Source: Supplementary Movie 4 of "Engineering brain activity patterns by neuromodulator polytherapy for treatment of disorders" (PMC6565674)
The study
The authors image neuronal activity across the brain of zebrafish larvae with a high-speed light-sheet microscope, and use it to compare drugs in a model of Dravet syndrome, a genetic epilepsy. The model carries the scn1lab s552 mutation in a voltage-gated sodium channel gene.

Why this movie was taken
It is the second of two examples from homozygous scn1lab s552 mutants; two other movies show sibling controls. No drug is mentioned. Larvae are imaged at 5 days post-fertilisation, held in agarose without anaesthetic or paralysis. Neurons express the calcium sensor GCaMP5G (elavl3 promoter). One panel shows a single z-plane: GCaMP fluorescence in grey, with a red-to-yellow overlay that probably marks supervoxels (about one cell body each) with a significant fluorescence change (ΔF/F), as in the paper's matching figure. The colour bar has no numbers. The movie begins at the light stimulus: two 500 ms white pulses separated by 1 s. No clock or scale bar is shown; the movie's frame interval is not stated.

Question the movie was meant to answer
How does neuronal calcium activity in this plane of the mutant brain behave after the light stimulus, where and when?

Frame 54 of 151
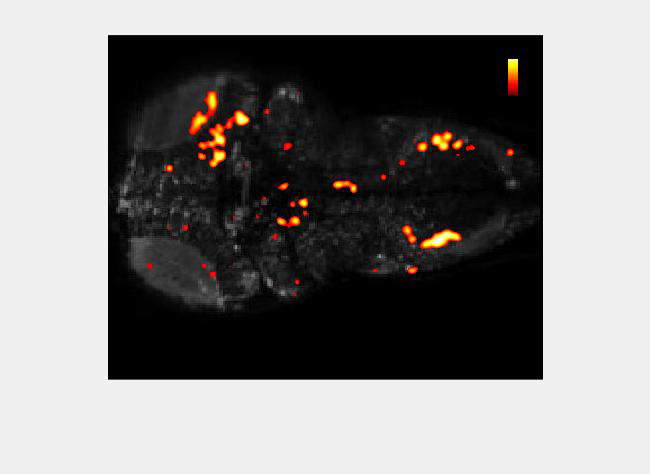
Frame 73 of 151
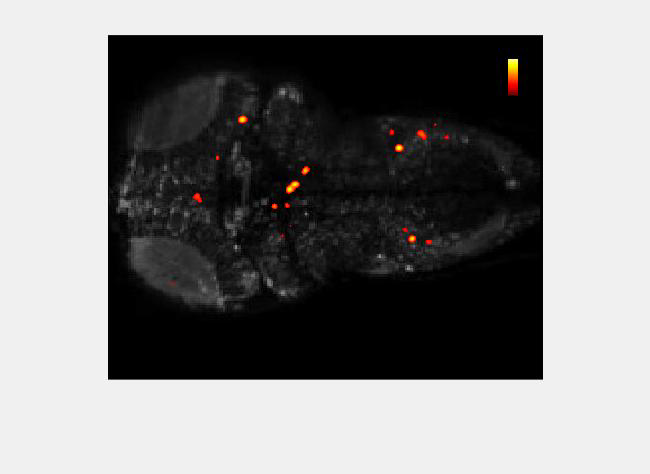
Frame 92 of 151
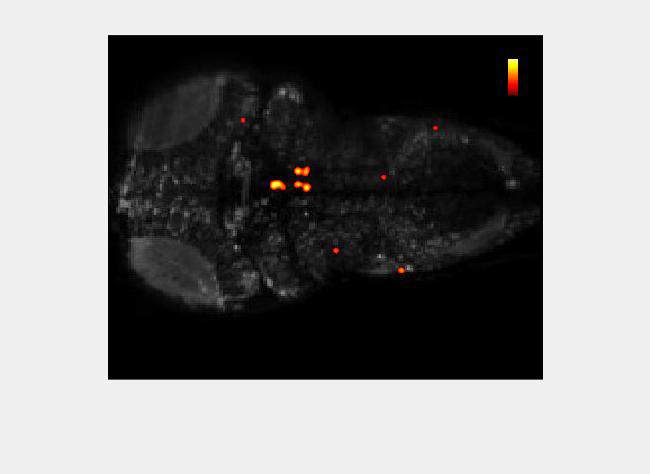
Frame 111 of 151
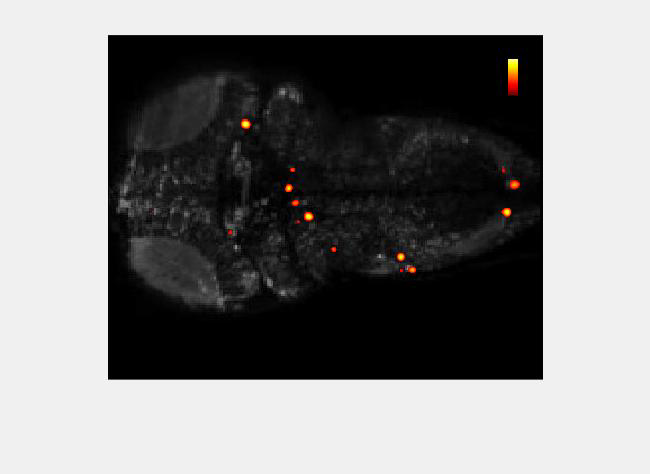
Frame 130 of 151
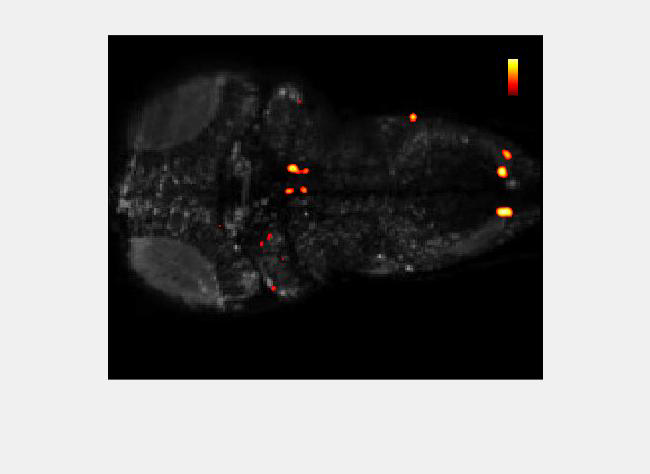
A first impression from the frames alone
The anterior hindbrain may swap sides four times at fairly even intervals, not twice. Seen in the sampled frames: the active cells lie mostly on side B at 54-65, side A at 73-92, side B at 99-108, side A at 121-133, then side B at 138. From 142 both sides are active, with a side-B site strongest at the end. Handovers fall near frames 70, 97, 116 and 136, roughly 20-26 frames apart. The notes counted two switches and called regular alternation unproven. Established: anterior hindbrain populations in other larvae alternate and bias turning [PMC4841782]. Inference: a slow oscillator with mutual inhibition may still run in this mutant after a discharge. Around frames 111-116 and from 142 both sides overlap, some cells lie very near the midline, and four crossings are too few to prove a rhythm.

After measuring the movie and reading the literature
Known left-right hindbrain alternation; movie's genotype label doubtful
Cells on the two sides of the front hindbrain do take turns in this one movie, changing sides about four times, but this matches a well-known turning circuit, the evenness is not established, and from frame 46 the movie closely matches a mirror image of a movie labelled as a healthy sibling.

Two cell groups beside the midline of the larval zebrafish hindbrain take turns being active and bias the fish left or right. The first reader proposed that this happens four times, fairly evenly, after the second discharge in a mutant. First, what could not be tested: the real period, because no frame interval is given; the mechanism and behaviour, because there is no tail readout or silencing; and a repeat in a larva that is clearly independent.

The alternation is seen in this one movie. The dominant side changes at frames 71-72, 96, 114-116 and 136, with r=-0.55 between sides (p 0.009-0.041 depending on window and midline). Across 14 active spots, 36 of 48 cross-side pairs are negatively correlated and 28 of 43 same-side pairs positively (p=0.003). The same boxes report r=+0.96 during the light response, so co-activation would have been detected. Against a clean alternation, several cells depart from their side, and both sides are lit around 108-117 and 142-147. In 3 other movies the test was borderline once and non-significant twice.

Evenness is not established: three intervals this similar arise by chance with probability 0.03 to 0.11, in a window chosen after seeing the data.

The best explanation is the known anterior hindbrain turning region. Dunn and colleagues describe it as highly antiphasic with stochastic transitions; Wolf and colleagues report a 20 s period and r=-0.43. The identity of these cells is inferred from position and pattern. The source passages and Figs 1, 2 and 4 do not show it.

The mutant reading is weakened by the movie itself. From frame 46 the pattern matches Movie 6, labelled a sibling, flipped top to bottom: 0.58 mean best match against 0.35 unflipped. After the discharge, frame order also matches better than shuffles (p=0.003), although over 46-66 the evidence is marginal (p=0.043), the all-frame alignment barely exceeds the best shuffle, and frames 1-45 do not match. Grey texture agrees on one shift in 7 of 7 regions. I infer one larva, mirrored, in neighbouring planes; an export or labelling error is possible, but the files do not say which label is right. Movies 5 and 6 also contain a looped segment.

The finding is a real but ordinary case of known switching. Its mutant-specific reading should wait for raw recordings with genotype, plane and timestamps, and longer mutant and sibling recordings with swim readout.

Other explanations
1) Independent flicker of a few thresholded cells, about 7%. For: 14 peaks, few epochs, weak 108-128. Against: side structure p=0.003 and 0.0005, shift p 0.009-0.041. 2) Evenly paced oscillator rather than stochastic switching, about 25%. For: intervals near 24, 19 and 21. Against: only three, P 0.03-0.11, late overlap, uneven frame correspondence with Movie 6 (46, 73, 97 align to 24, 41, 53); Dunn describes stochastic transitions. 3) Post-seizure rebound or reset peculiar to scn1lab mutants, about 5%. Against: similar sequence, mirrored, in a sibling-labelled movie. 4) Movie 4-Movie 6 match is only common anatomy or stereotyped activity, about 15%. For: all-frame alignment barely beats the best of 100 shuffles; marginal order over 46-66; frames 1-45 unmatched. Against: flipped image only, post-discharge order p=0.003, Movie 4-Movie 5 grey match lower in either orientation (0.14-0.41). 5) Drift or focus: not testable on the static grey background.

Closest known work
Nearest: PMC5608914 (Wolf 2017, passages opened): same region self-oscillates in eye-fixed larvae, period about 20 s, r=-0.43; same signature, with the time base this movie lacks. PMC4841782 (Dunn 2016, passages opened): highly antiphasic anterior hindbrain clusters, turn bias, suggestive mutual inhibition; with fictive swim readout. PMC10171858 (passages opened): slow left-right alternation, rate varies with temperature and animal. PMC6829503 (passages opened): scn1Lab LFP and calcium in the tectum, no oscillator passage returned. What would be left as new is only persistence after a discharge in an scn1lab mutant, which this movie cannot establish; searches returned no such test by title or opening.

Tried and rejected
Midline misplacement (three midlines; four handovers persist). Large-scale repeats in Movie 4 (no consecutive duplicate frames; no loop like those of Movies 5 and 6 at lags 51 and 46). Overlay unable to show co-activation (rejected, r=0.96 in 14-45). Movies 3 and 6 as independent repeats (not usable). Seconds per frame from the light pulses (not recoverable with confidence). The abrupt 45-to-46 change, mask overlap 0.0, could be a discharge or a splice: left open; the 67-151 analysis avoids it. Not runnable: raw dF/F, tail readout, silencing.

